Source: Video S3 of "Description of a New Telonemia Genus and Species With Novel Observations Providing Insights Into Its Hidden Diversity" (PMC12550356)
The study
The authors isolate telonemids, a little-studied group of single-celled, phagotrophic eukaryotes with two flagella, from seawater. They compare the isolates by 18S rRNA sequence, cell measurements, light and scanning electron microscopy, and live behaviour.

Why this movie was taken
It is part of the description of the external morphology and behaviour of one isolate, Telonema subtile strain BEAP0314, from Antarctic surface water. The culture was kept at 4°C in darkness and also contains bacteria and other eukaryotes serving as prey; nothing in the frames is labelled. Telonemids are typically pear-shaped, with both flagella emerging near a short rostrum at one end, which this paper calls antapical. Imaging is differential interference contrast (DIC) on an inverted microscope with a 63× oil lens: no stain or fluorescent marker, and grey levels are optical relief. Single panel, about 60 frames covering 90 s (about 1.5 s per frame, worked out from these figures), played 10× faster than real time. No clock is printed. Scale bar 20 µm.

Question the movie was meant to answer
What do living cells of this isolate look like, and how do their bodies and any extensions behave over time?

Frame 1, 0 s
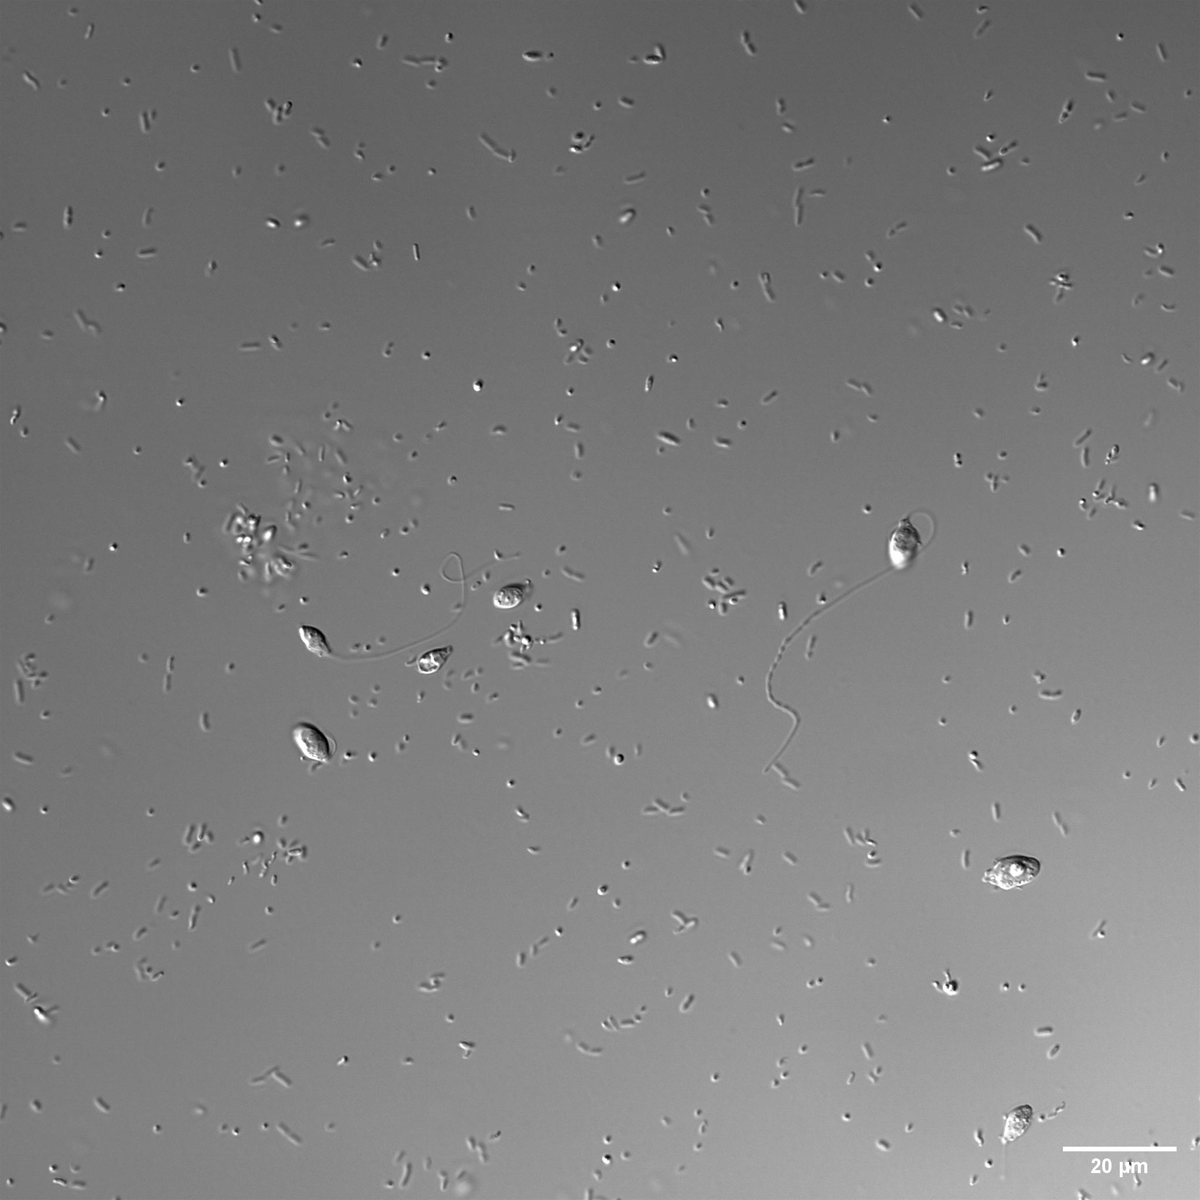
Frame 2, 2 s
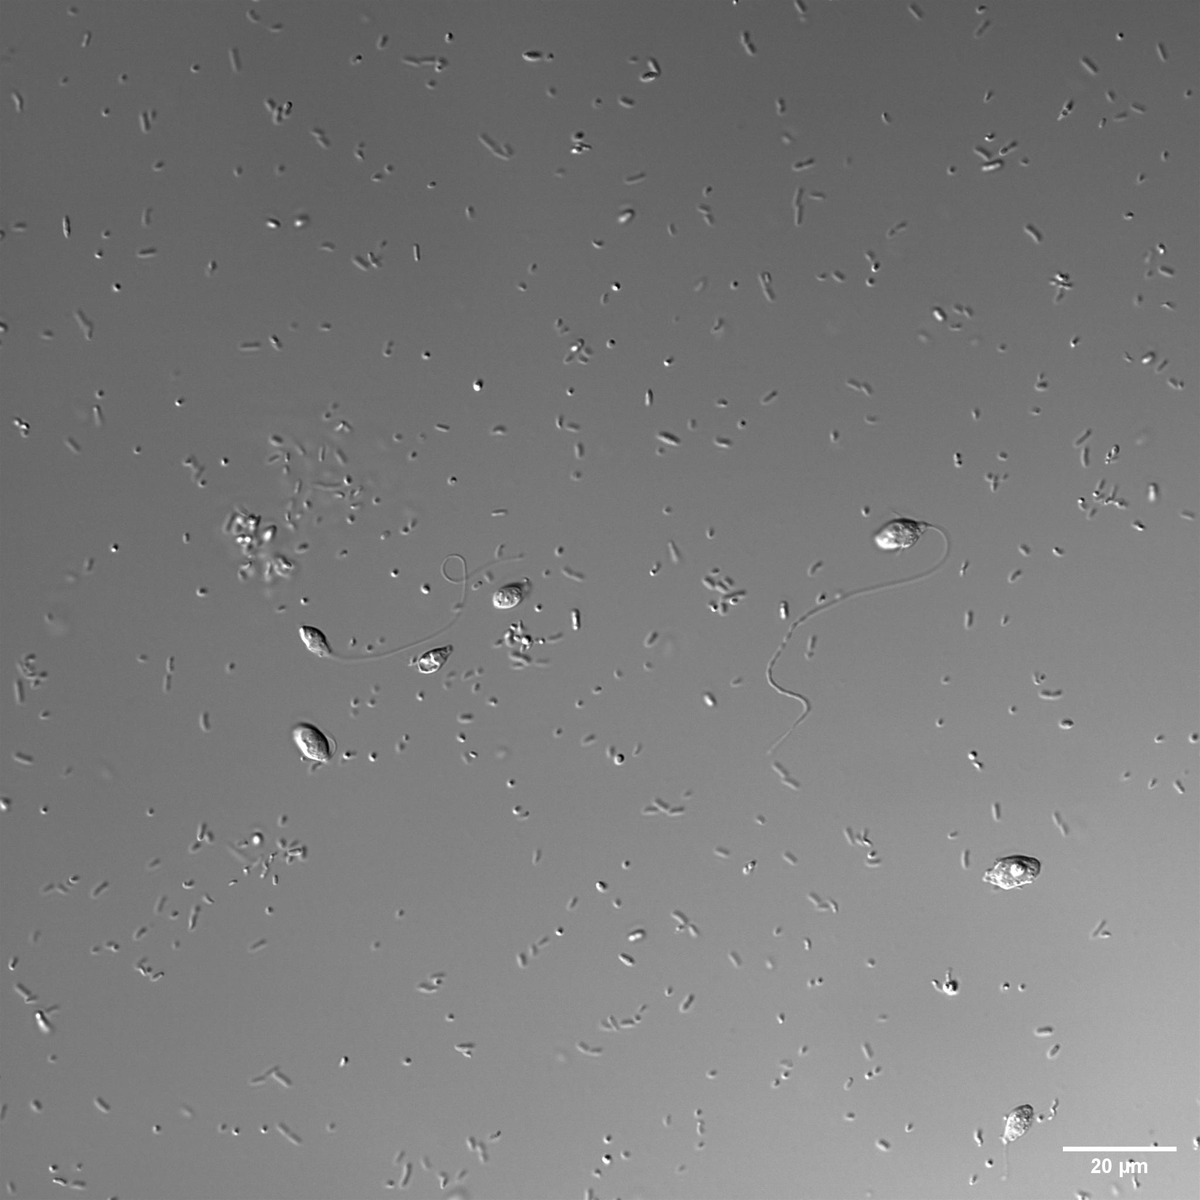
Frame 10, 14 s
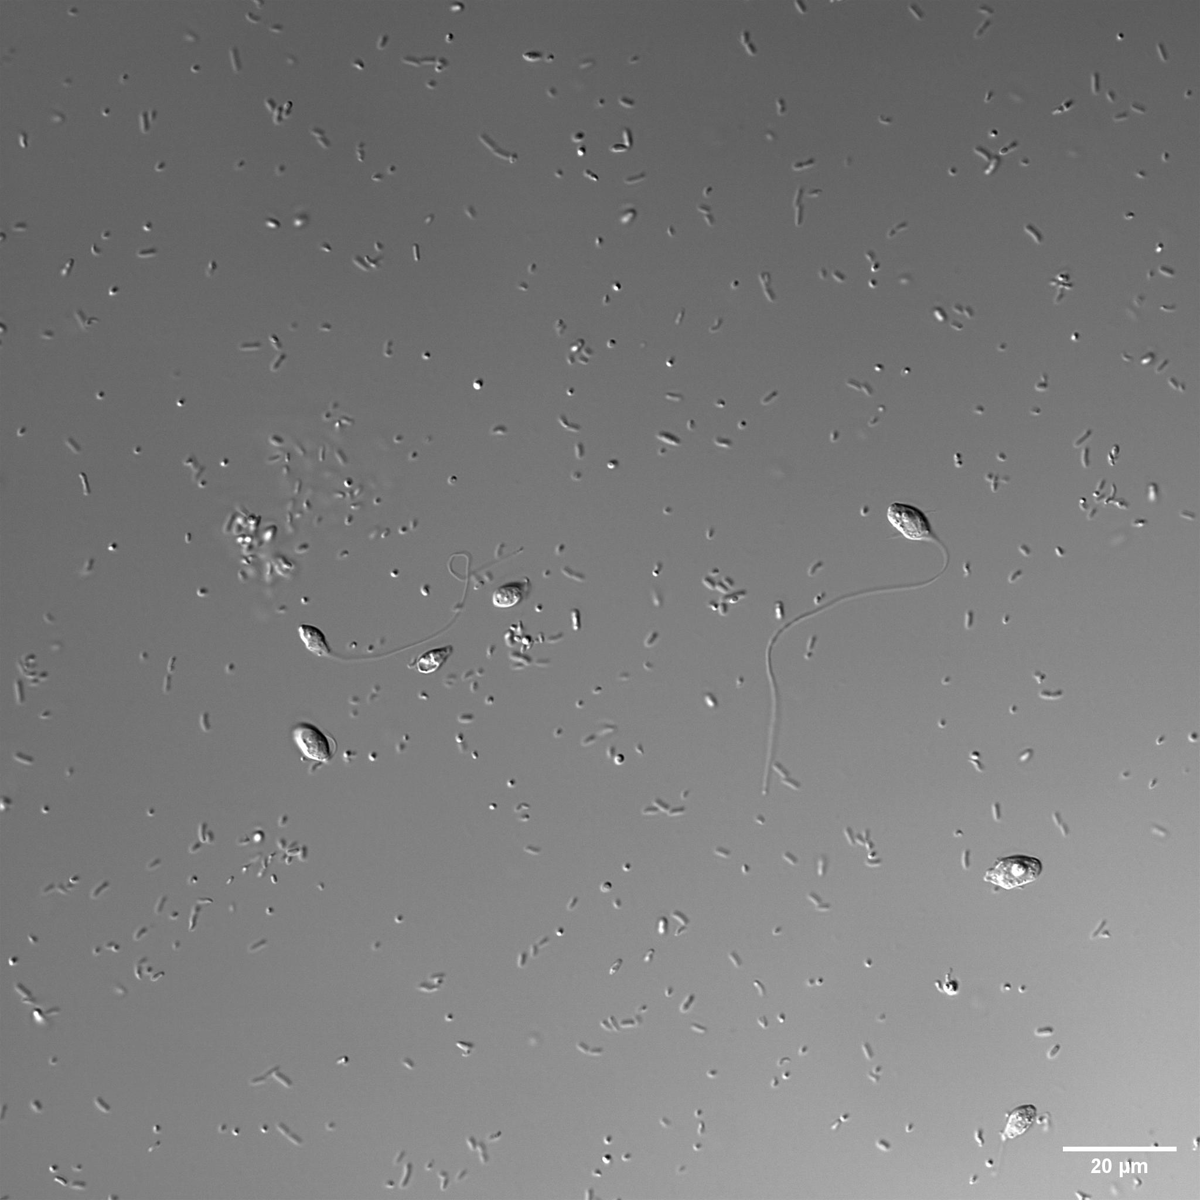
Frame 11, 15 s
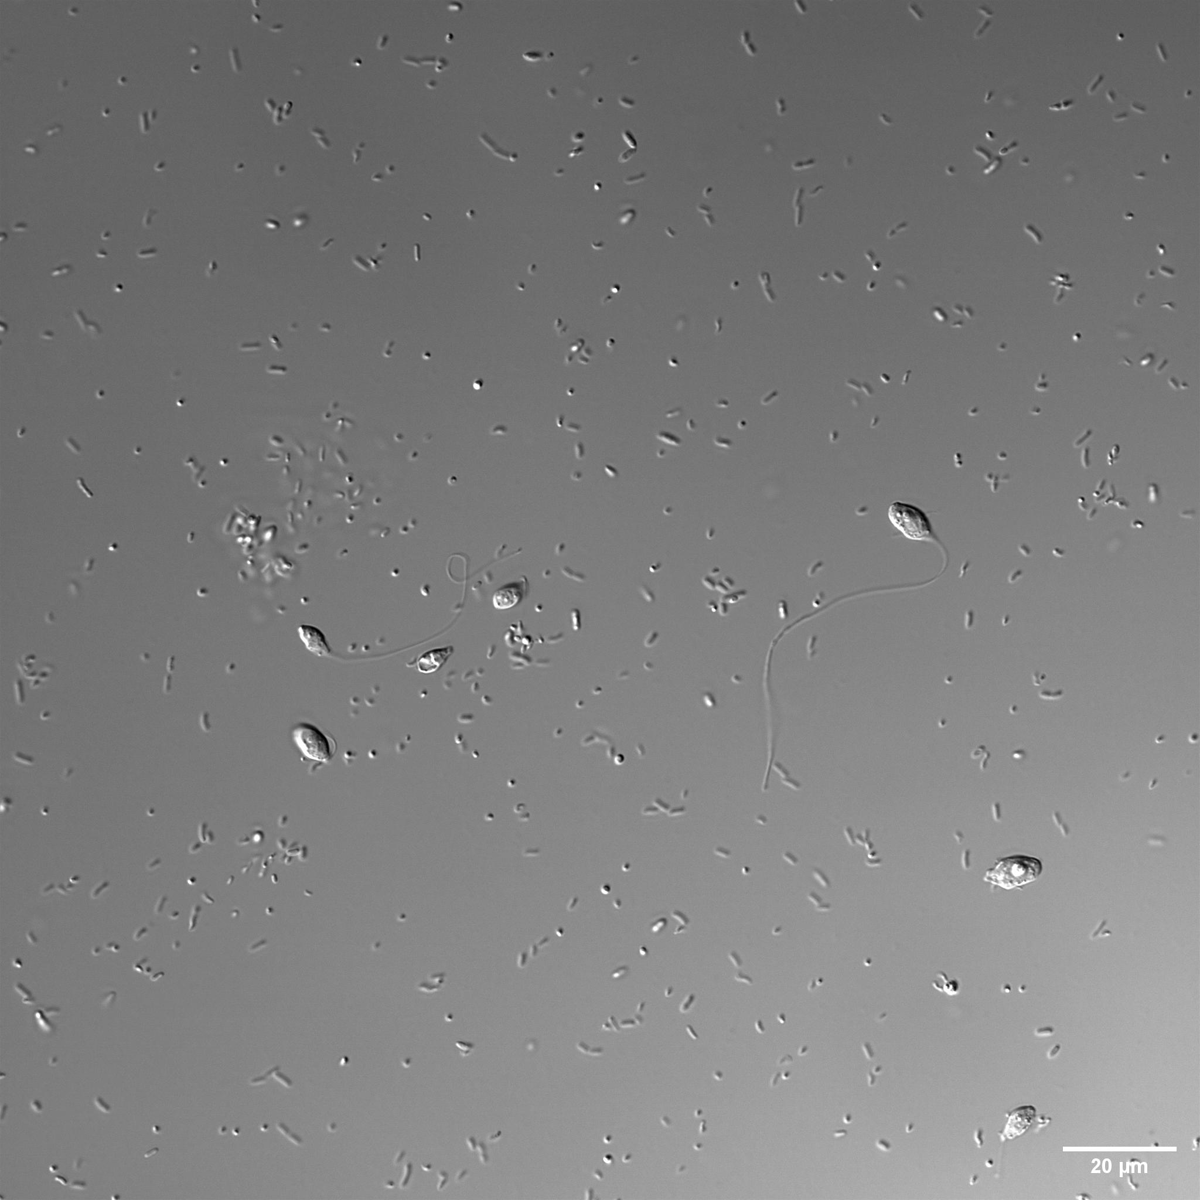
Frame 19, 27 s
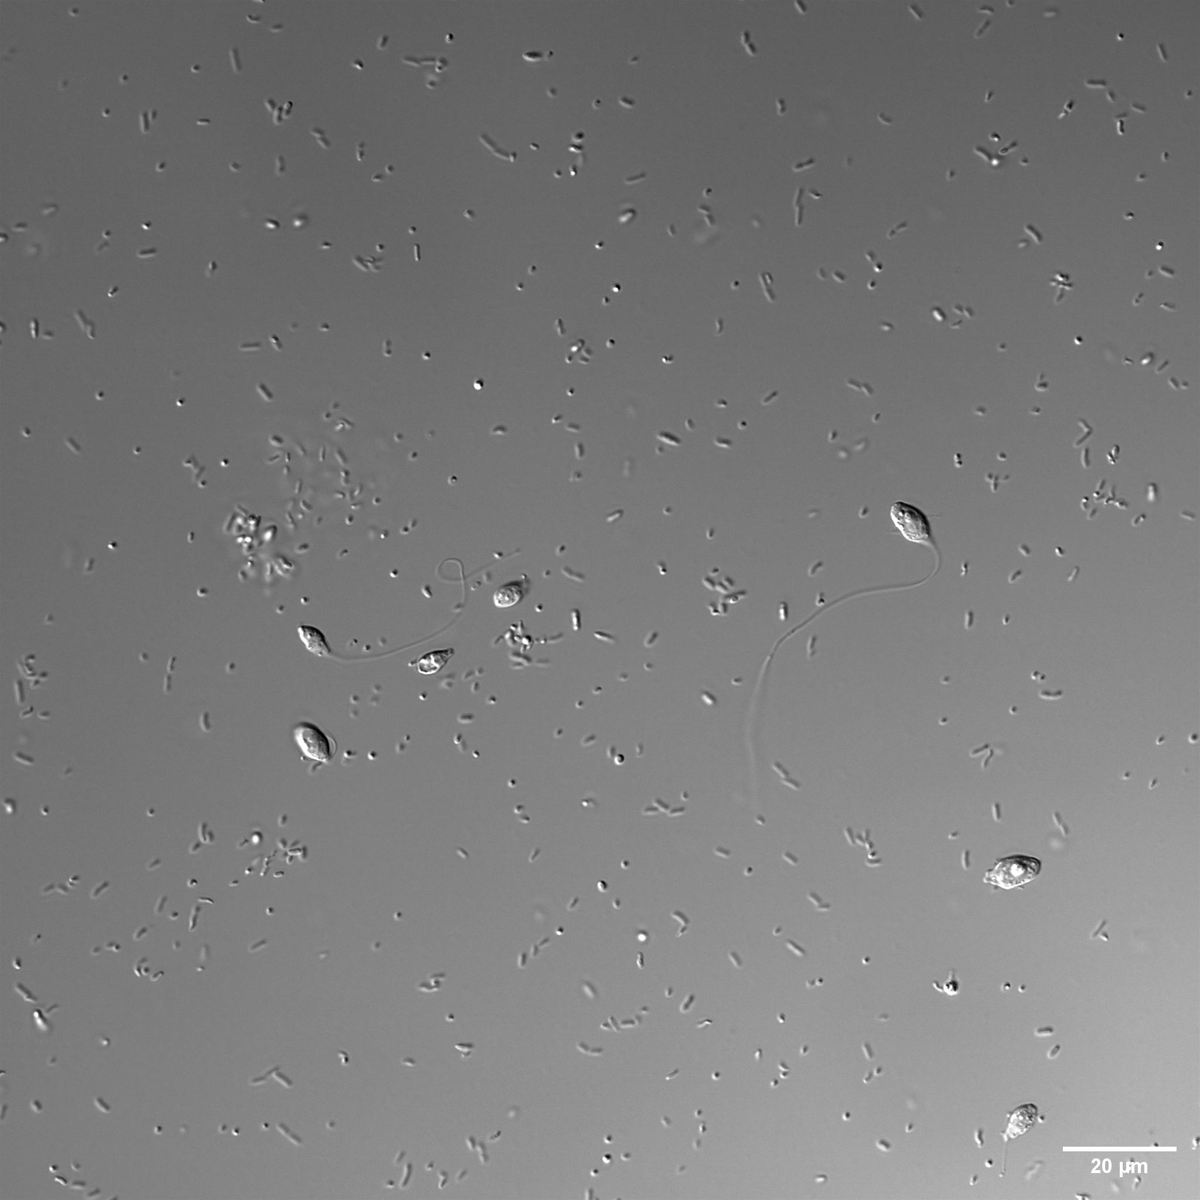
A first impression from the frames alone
An extension about 60-70 µm long, roughly seven body lengths, kept at near-constant length while it changes shape. The frames show one continuous thread from the narrow end, traced in the notes at about 65 µm throughout, beside a body of about 9 µm. The background mentions only two flagella and a rostrum, and flagella of another isolate of the species are about body length (cited in the notes). The extension is therefore either a very long pseudopodium or a greatly modified flagellum. Near-constant length during repeated bending argues against ordinary extend-and-retract pseudopod behaviour and suggests a stable internal skeleton (inference). It could serve as a tether, a feeler or a prey-trapping line.

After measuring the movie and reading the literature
Long cell thread keeps its length while bending
In a 90-second film, two of seven pear-shaped ocean microbes trail a flexible thread about 55 to 66 µm long that bends without a length change beyond measuring error; the authors already describe the thread itself as new.

Telonemids are small predators with two flagella about as long as the body. Here one cell carries something else: a fine thread from its narrow end. The first reader judged it about 65 µm long and constant, and that holds. With the scale bar at 5.65 px/µm, tracing in 41 of 60 frames gives 66.0 ± 1.9 µm. There is no linear trend, and the spread is close to retracing error (1.2-1.8 µm), though block means drift by about 2 µm. A second cell, not mentioned by the first reader, has a looped thread of 52-56 µm in five frames. The other five pear-shaped cells lack one, so the count is 2 of 7.

The thread is not debris, since it follows the narrow end as the body turns. Two short spikes beside the body may be the flagella (inference). Figure 4o is better evidence, labelling two flagella and the extra structure on one cell. A giant flagellum is unlikely. What the thread is made of was not tested and cannot be told from these frames: constant length for 90 s fits a stiff core but also a pseudopod between growth phases.

One feature needs care. In the main cell, thread on the cell's side of a low-motion place shortens from 28.8 to 15.0 µm while the far side grows from 38.6 to 50.1 µm. I first read this as sliding. A direct test went against that: texture on the thread moved about 1.9 µm over frames 20-32, where about 10 was expected. Shading tied to thread direction could hide real sliding, so this is weak evidence, but sliding is not shown. The second thread shows no such change. Early beaded shading may be twist or optics; my pitch measurement failed. Particles drift in the chamber, so some bending may be passive.

The discovery belongs to the authors. Their Results describe a novel 'elongating structure' independent of the flagella, up to 71.2 µm, citing this video, and their Discussion proposes attachment, sensing or haptonema homology. Figure 4p appears to show the second cell. What I did not find there is length over time. The nearest other telonemid case is the 2.2-10.7 µm posterior pseudopodium of T. papanine; the nearest organelle is the haptonema, which can exceed 100 µm. The observation is confirmed in two threads, the skeleton claim is untested, and the finding is mostly already reported.

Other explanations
1. Greatly modified flagellum (10%). For: long, flexible, constant length. Against: Figure 4o shows two ordinary flagella plus the structure.
2. Detached debris or mucus (4%). Against: it stays joined to the narrow end through the body's turn and recurs on a second cell.
3. Two overlapping filaments over part of the length (10%). For: helix-like shading in frames 1-4 and faint double lines out of focus. Against: a single tip, one line in sharp frames; DIC shading near the shear axis and defocus look the same.
4. An extend-and-retract pseudopod in a steady phase (25%, compatible with the best explanation). For: 90 s is short, the paper says it can elongate and shorten, and block means drift by about 2 µm. Against: no linear trend.
5. How length moves past x = 830. Sliding: predicted by geometry, but surface texture did not move with it. Over frames 20-32 the texture shifts sum to about 1.9 µm where geometry predicts about 10. The control recovered 120 of 120 synthetic shifts, but did not mimic shading locked to thread direction, so the test is weak. Basal loss balanced by tip growth, or a change in out-of-plane slack, remains open.
6. Passive drift as the source of bending (30%). For: particles drift in parallel tracks. Against: sharp bends change within 1-2 frames (frames 11-12, 22-24, 43-46). Active undulation is the authors' reading, not proved here.

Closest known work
Nearest: PMC12550356 (opened; the source). Same structure, same movie, same length scale. Left as new: a length-against-time measurement (2 threads), the count of 2 of 7 cells, and the redistribution in one thread.
PMC8924772 (opened): T. papanine has a thin posterior pseudopodium 2.2-10.7 µm long for attachment; T. subtile Tel-1 is given only two 7.5-9.2 µm flagella. Differs in end of the cell, length and motion.
PMC6398456 (opened): the haptonema is microtubule-based, can exceed 100 µm, attaches, glides, coils and twists. Similar in form; different lineage; no rapid coiling seen here, though 1.5 s sampling could miss it.
PMC12676123 (opened by keyword): no matching appendage in the passages returned.
PMC5215566: seen in search only, not opened.

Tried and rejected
Debris: rejected by continuity and a second cell. Length change beyond error: none as a trend; block drift of about 2 µm reported. Sliding by texture: not supported. Sliding in the second cell: proximal waypoints were shared between frames, so its constant 26.2 µm is uninformative; the distal part, 25.4-28.6 µm, shows no progressive change. Helical pitch: uninformative. S1/S2: wrong species and small fields.

